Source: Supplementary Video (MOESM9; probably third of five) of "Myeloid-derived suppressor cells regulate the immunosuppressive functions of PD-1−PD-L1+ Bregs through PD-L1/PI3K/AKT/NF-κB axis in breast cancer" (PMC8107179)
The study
The authors coculture myeloid-derived suppressor cells (MDSCs), purified with Gr-1 beads from spleens of mice bearing 4T1 mammary tumours, with B cells from normal mouse spleens, and test the role of PD-1 and PD-L1 in how the two cell types affect each other.

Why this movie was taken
It belongs to a live-imaging set comparing five groups, including MDSCs transfected with PD-1 siRNA, B cells transfected with PD-L1 siRNA, and negative controls. Which group this file shows is not known. B cells are labelled with CFSE (green); the unlabelled grey cells in the transmitted-light image should be mainly MDSCs. The coculture was stimulated with LPS and anti-CD40 in a glass-bottom dish; the general coculture protocol uses one B cell to five MDSCs. Single panel. The methods give 24 h of recording and x20 magnification for quantification; frame interval is not given, and no clock or scale bar is visible.

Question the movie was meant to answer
How do B cells and MDSCs move and contact each other over time in this group, and how often?

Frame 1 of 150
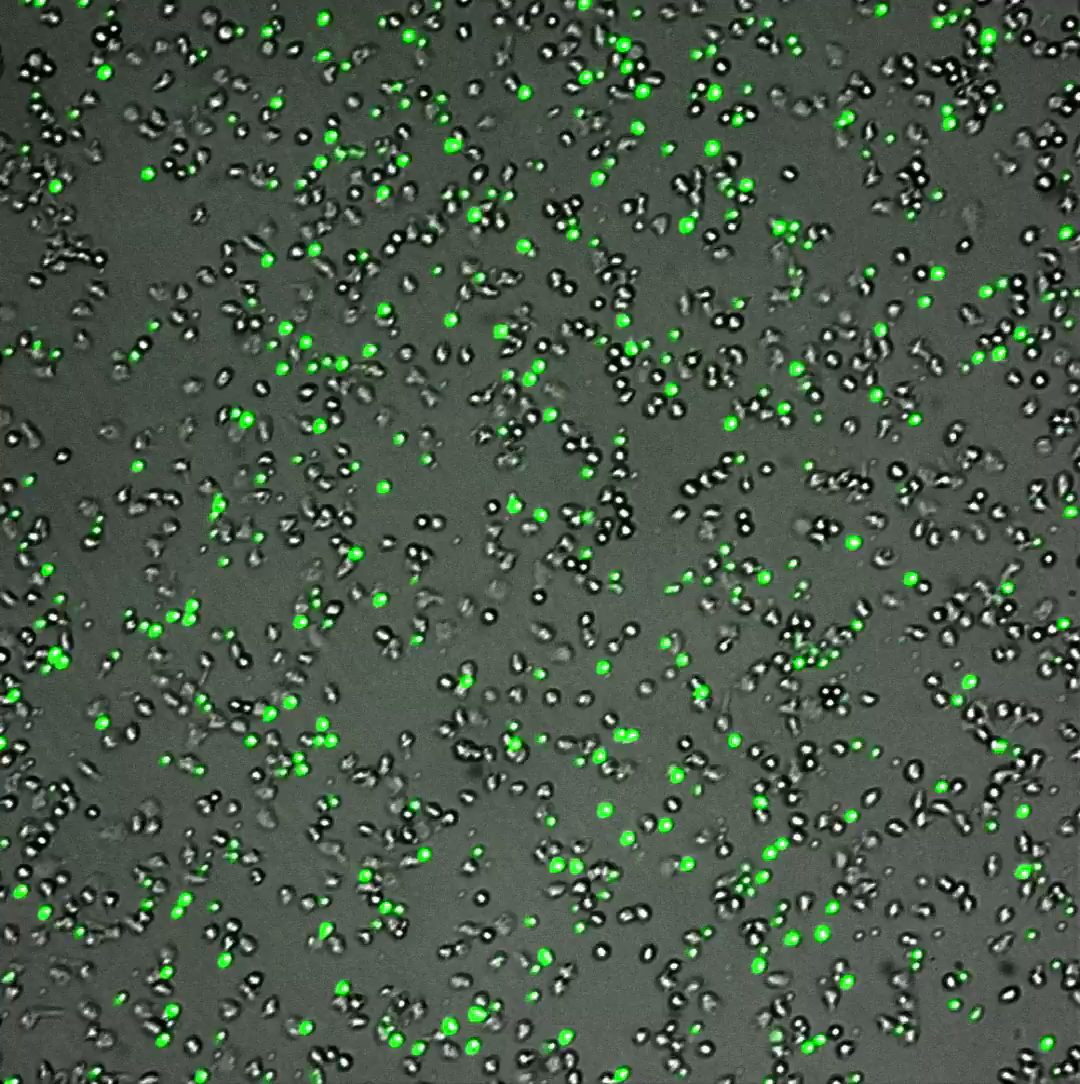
This dish holds two mouse spleen populations that meet in tumour-driven immune suppression: CFSE-labelled B cells from healthy mice, and unlabelled cells that should be mainly Gr-1-selected MDSCs, a mix of neutrophil-like and monocyte-like myeloid cells expanded by the 4T1 tumour. LPS acts through TLR4, which both cell types can carry, and anti-CD40 stands in for T-cell help; in other work this pairing makes B cells enlarge and divide, which would dilute CFSE. MDSCs can redirect B cells by secreted factors or by touch. PD-1 binding PD-L1 needs membranes in contact, so the frequency and duration of encounters matter here, although this file's knockdown or control group is unknown.

The culture has already settled and is not uniformly resting. Unlabelled cells outnumber B cells; many are round, but others are elongated, spread or drawn into tails, suggesting that some myeloid cells have adhered and polarised to crawl. Most B cells are round and compact. Their CFSE bodies grade in size without a clearly separate tiny class, so the smaller ones may be resting B cells, cells above or below the focal plane, or dying cells. Some B cells sit alone and others abut unlabelled cells in loose clusters. One frame cannot separate true adhesion from chance crowding; persistence over time will.

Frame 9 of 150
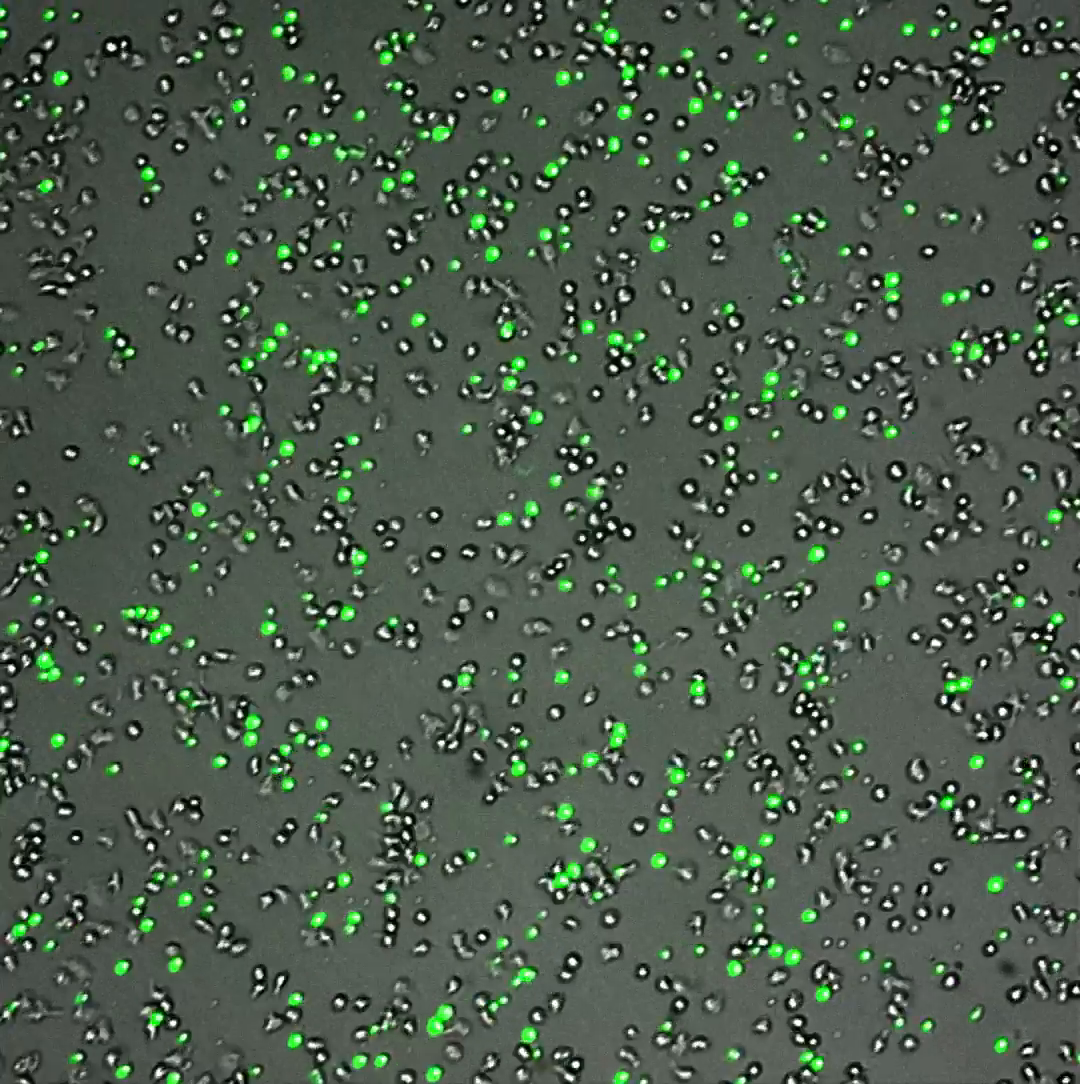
The two cell types move differently from the outset. Free B cells shift in a shared leftward direction in both displacements, whereas isolated unlabelled cells either stay put or make short moves of less than a body length in scattered directions. A common push that acts on B cells but not on their neighbours suggests that B cells are loosely held and slide or roll passively, probably in a weak current or on a slight tilt, while probable MDSCs grip the glass and some crawl on it. A directed B-cell response is not excluded.

Contacts therefore arise from both sides. A B cell near the upper-left edge stays in place while unlabelled cells come up to it, so here the probable MDSC delivers the encounter. In the upper right-centre, what is probably one B cell joins a loose group of unlabelled cells and remains there. Nearby, two drifting B cells come together and stay paired, so B-B contact is happening alongside B-MDSC contact. Whether PD-1/PD-L1 engages in these contacts is not visible.

CFSE shows no clear dilution or division. The movie holds each image for several frames, so speeds cannot be inferred from frame number.

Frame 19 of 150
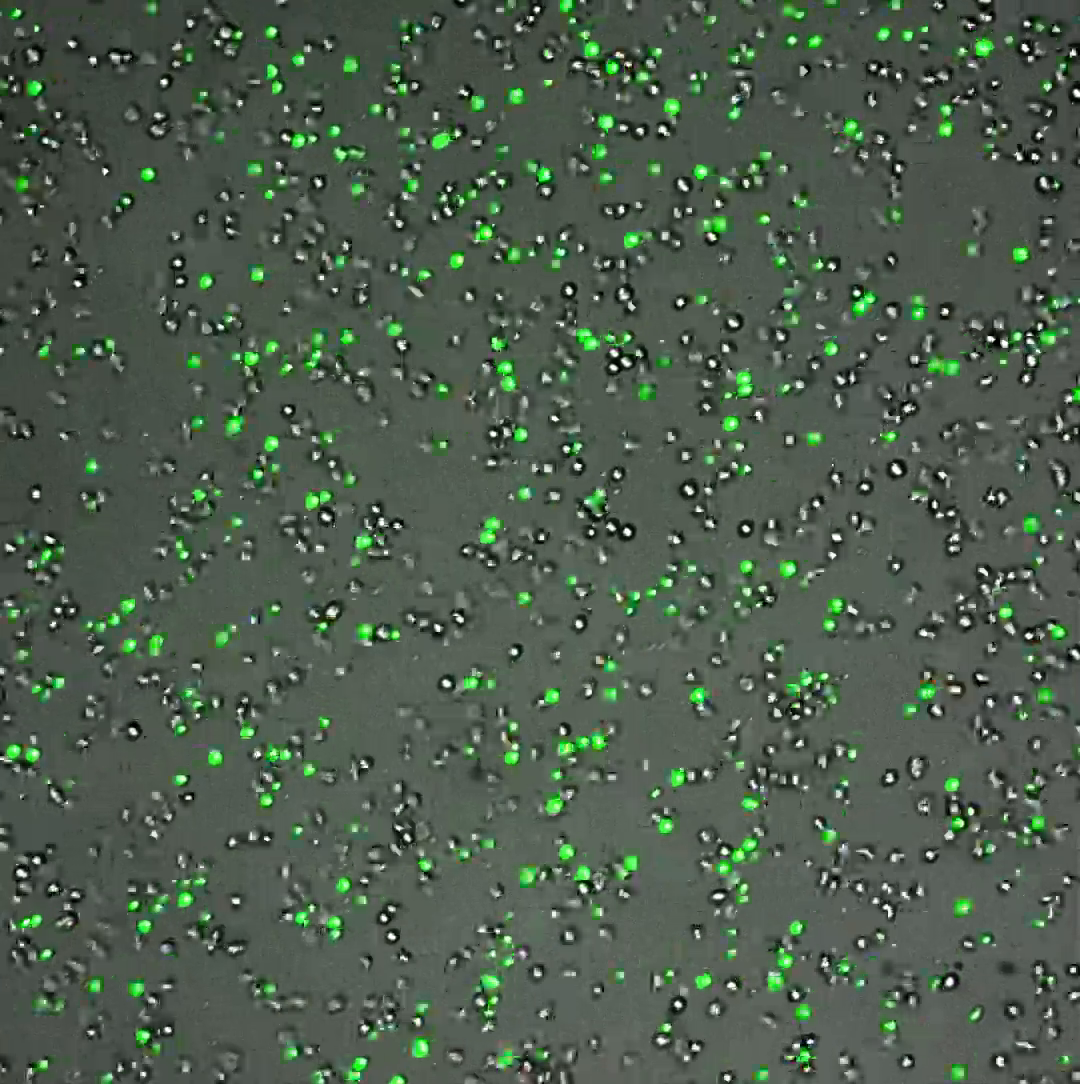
Many B cells are now being displaced in a common direction while most probable MDSCs are not. Single B cells across the dish shift left and slightly downward by a body length or more per displacement. Isolated unlabelled cells mostly stay or make short moves without a shared direction, so this is not the dish moving under the camera. A weak current or tilt that only loosely attached cells follow is the simplest explanation, with myeloid adhesion resisting it. Some B cells also hold still, so B cells differ in adhesion among themselves.

This makes a useful test of contact. Two B-cell pairs toward the right edge travel as units, so their partners are probably adherent. Right of centre, another pair drifts closer to a B cell that stays in place, showing how drift alone can create encounters. Below and right of centre, B cells and unlabelled cells now form a tighter mixed cluster, consistent with aggregation, though PD-1/PD-L1 involvement cannot be inferred.

Compression smears the spread cells, so their apparent rounding and the patchy CFSE dimming are not evidence of retraction or division.

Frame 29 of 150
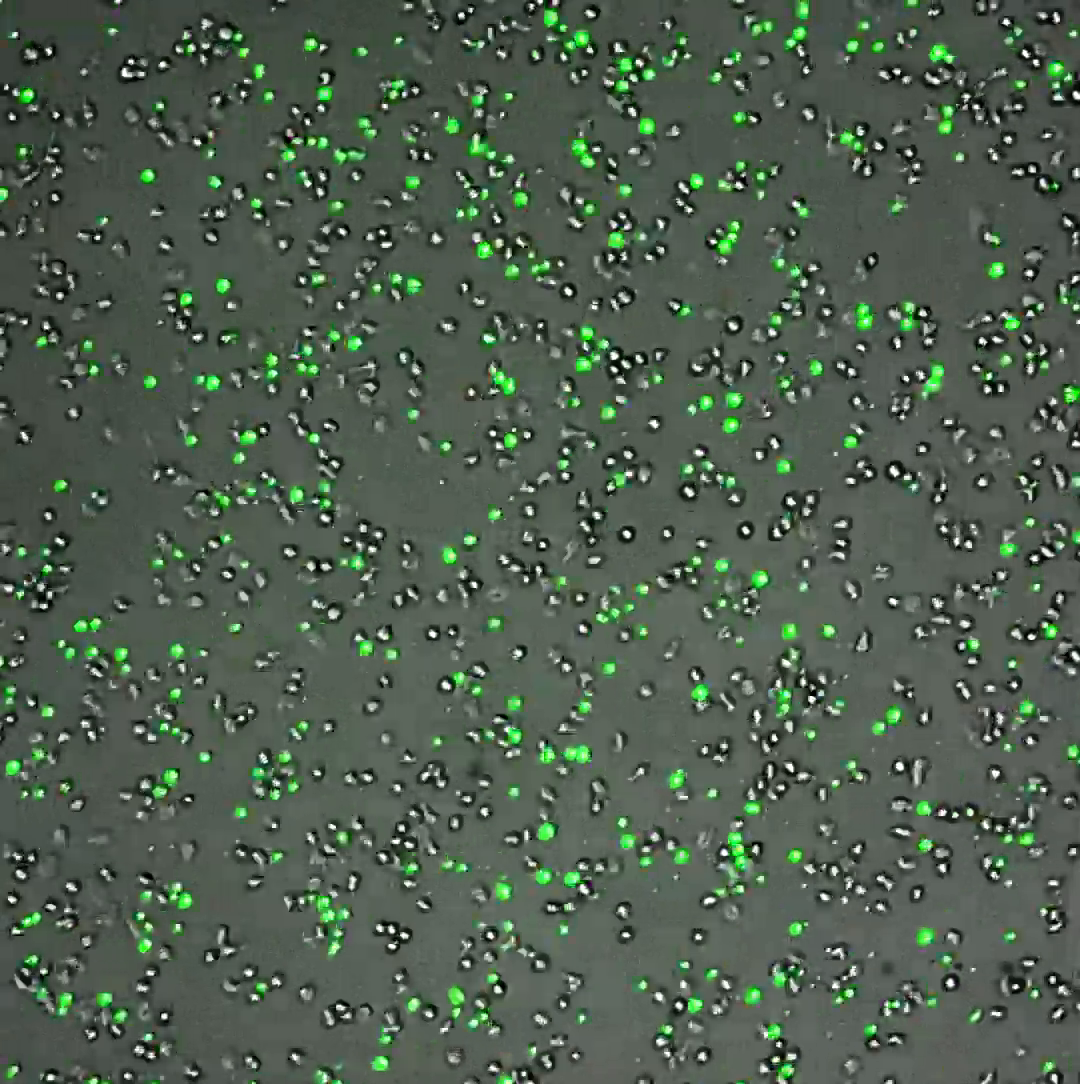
The drift continues to sweep loosely held B cells past a largely anchored myeloid population, so it is still making and breaking contacts without evidence of directed search. Many B cells shift together left and downward by about two body lengths, yet the one near the upper left and several in the centre stay put. Just right of centre, an unlabelled cell, probably myeloid, stretches into a long thin process and then shortens and fades while staying near the same place, so myeloid cells remodel their shape even when they do not travel.

Bond strength differs between B-cell pairs. The pair right of centre, near the edge, turns but stays joined. One near the centre drifts, swings from stacked to side by side, then appears to part slightly, suggesting weak adhesion.

The mixed cluster I described as tightening is now looser, so that aggregation was not stable. Spread, elongated myeloid cells remain, and no B-cell division is convincing.

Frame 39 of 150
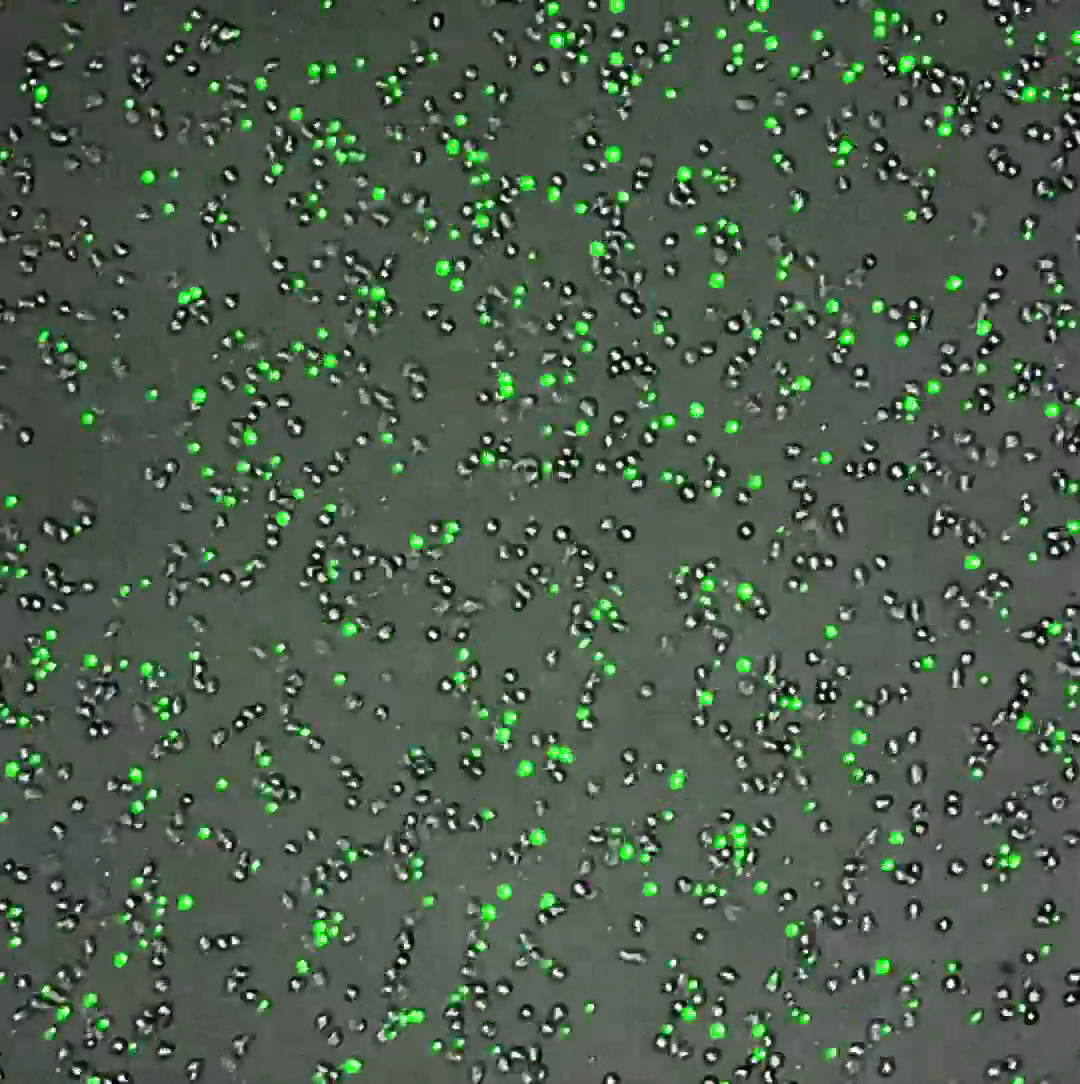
Weakly held B cells keep riding the leftward drift past anchored ones, and whether they stick depends on the particular encounter. Right of centre, the two B cells that had drifted close to a stationary B cell have now moved on and left it behind, so closeness there did not produce a bond. Just left of centre, three B cells strung out in a line draw together: the trailing one catches up with its neighbour, and the two are still touching at the end. Their paths differ in length and slope, so uneven adhesion, local flow or some crawling probably adds to the common drift.

Mixed contact can also hold. In the lower right-centre, several B cells remain stacked beside unlabelled cells while single B cells are displaced by up to about three body lengths. This supports adhesion in that cluster, although settled cells could also be shielding one another, and PD-1/PD-L1 involvement stays unseen. No B-cell division is convincing.

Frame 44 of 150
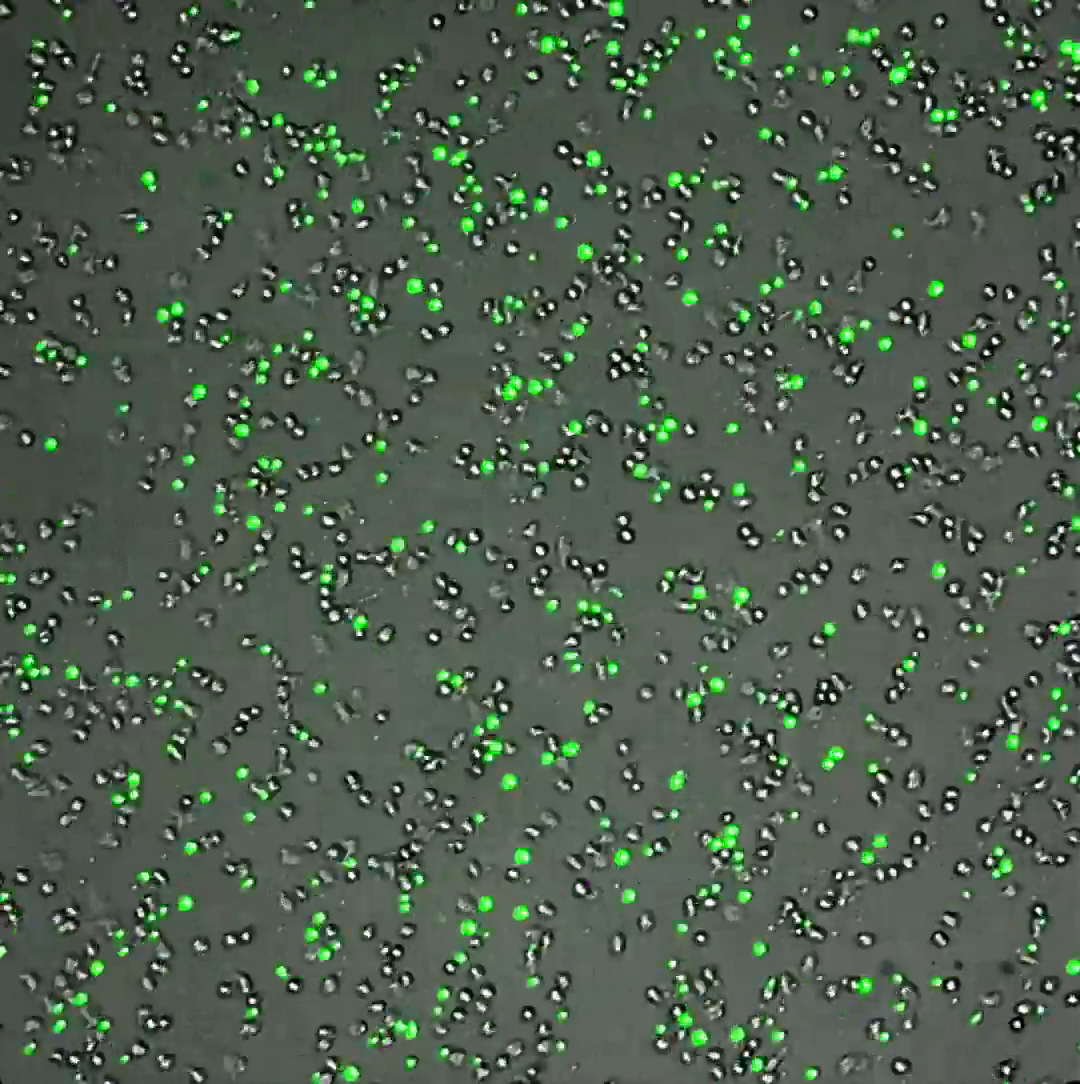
The drift is now adding B cells to clusters as anchored cells act as catch points. Just above the centre, two neighbouring B cells are carried leftward onto a stacked pair that barely moves, making a tight group of about four. Right of this, one B cell leaves a stationary neighbour and closes on another, so one displacement can both end and begin an encounter. Toward the lower right, two B cells travel together and end up touching. All this appears in a single step, so neither contact duration nor approach path can be read from it.

Not all movement fits passive drift: a B cell beside unlabelled cells in the lower left-centre probably shifts slightly the opposite way, suggesting crawling or a push from a moving myeloid neighbour. The mixed lower right-centre cluster persists but loses its stacked arrangement, so its members stay associated while rearranging, rather than forming a rigid aggregate. The B-cell grouping looks like recruitment, not division.

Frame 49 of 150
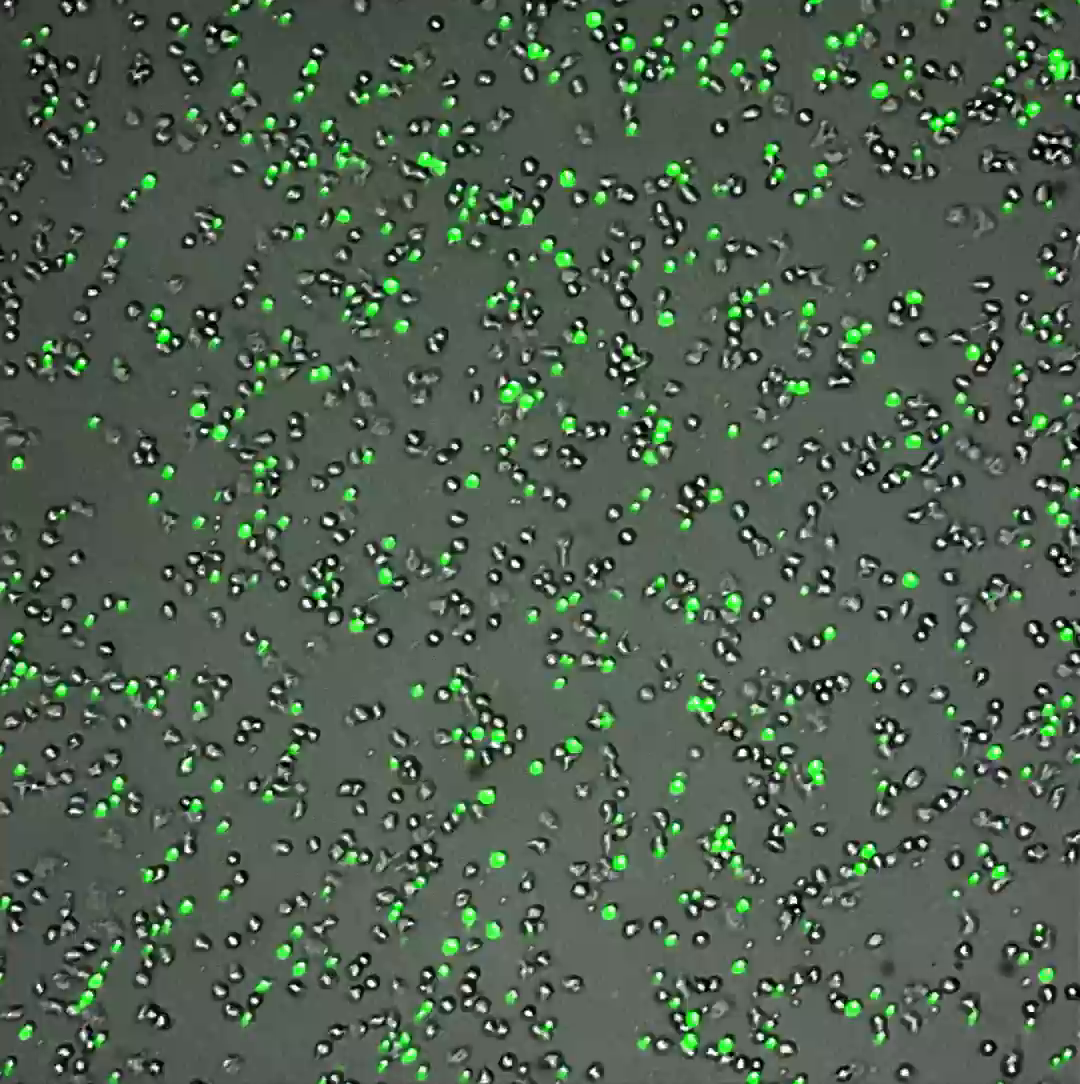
The B cells caught just above the centre stay together while their neighbours drift on, so this contact probably involves real adhesion. The group of about four holds its place but repacks from a row into a tighter clump, as cells held by pliable contacts can. The lower right-centre cluster also persists; its B cells bunch more closely as loose cells pass.

Capture continues below and right of centre, where one drifting B cell reaches a nearly stationary one and the two touch. In the upper centre, two B cells shift left and downward and come to lie among unlabelled cells, gaining probable MDSC contacts. Below centre, one B cell leaves a mixed group while others rearrange within it, so contacts are lost too.

The drift arrives as one abrupt step, so it gives no crawling speed. Pale ends on many B cells may be offset between the two channels, not polarisation. No division is convincing.

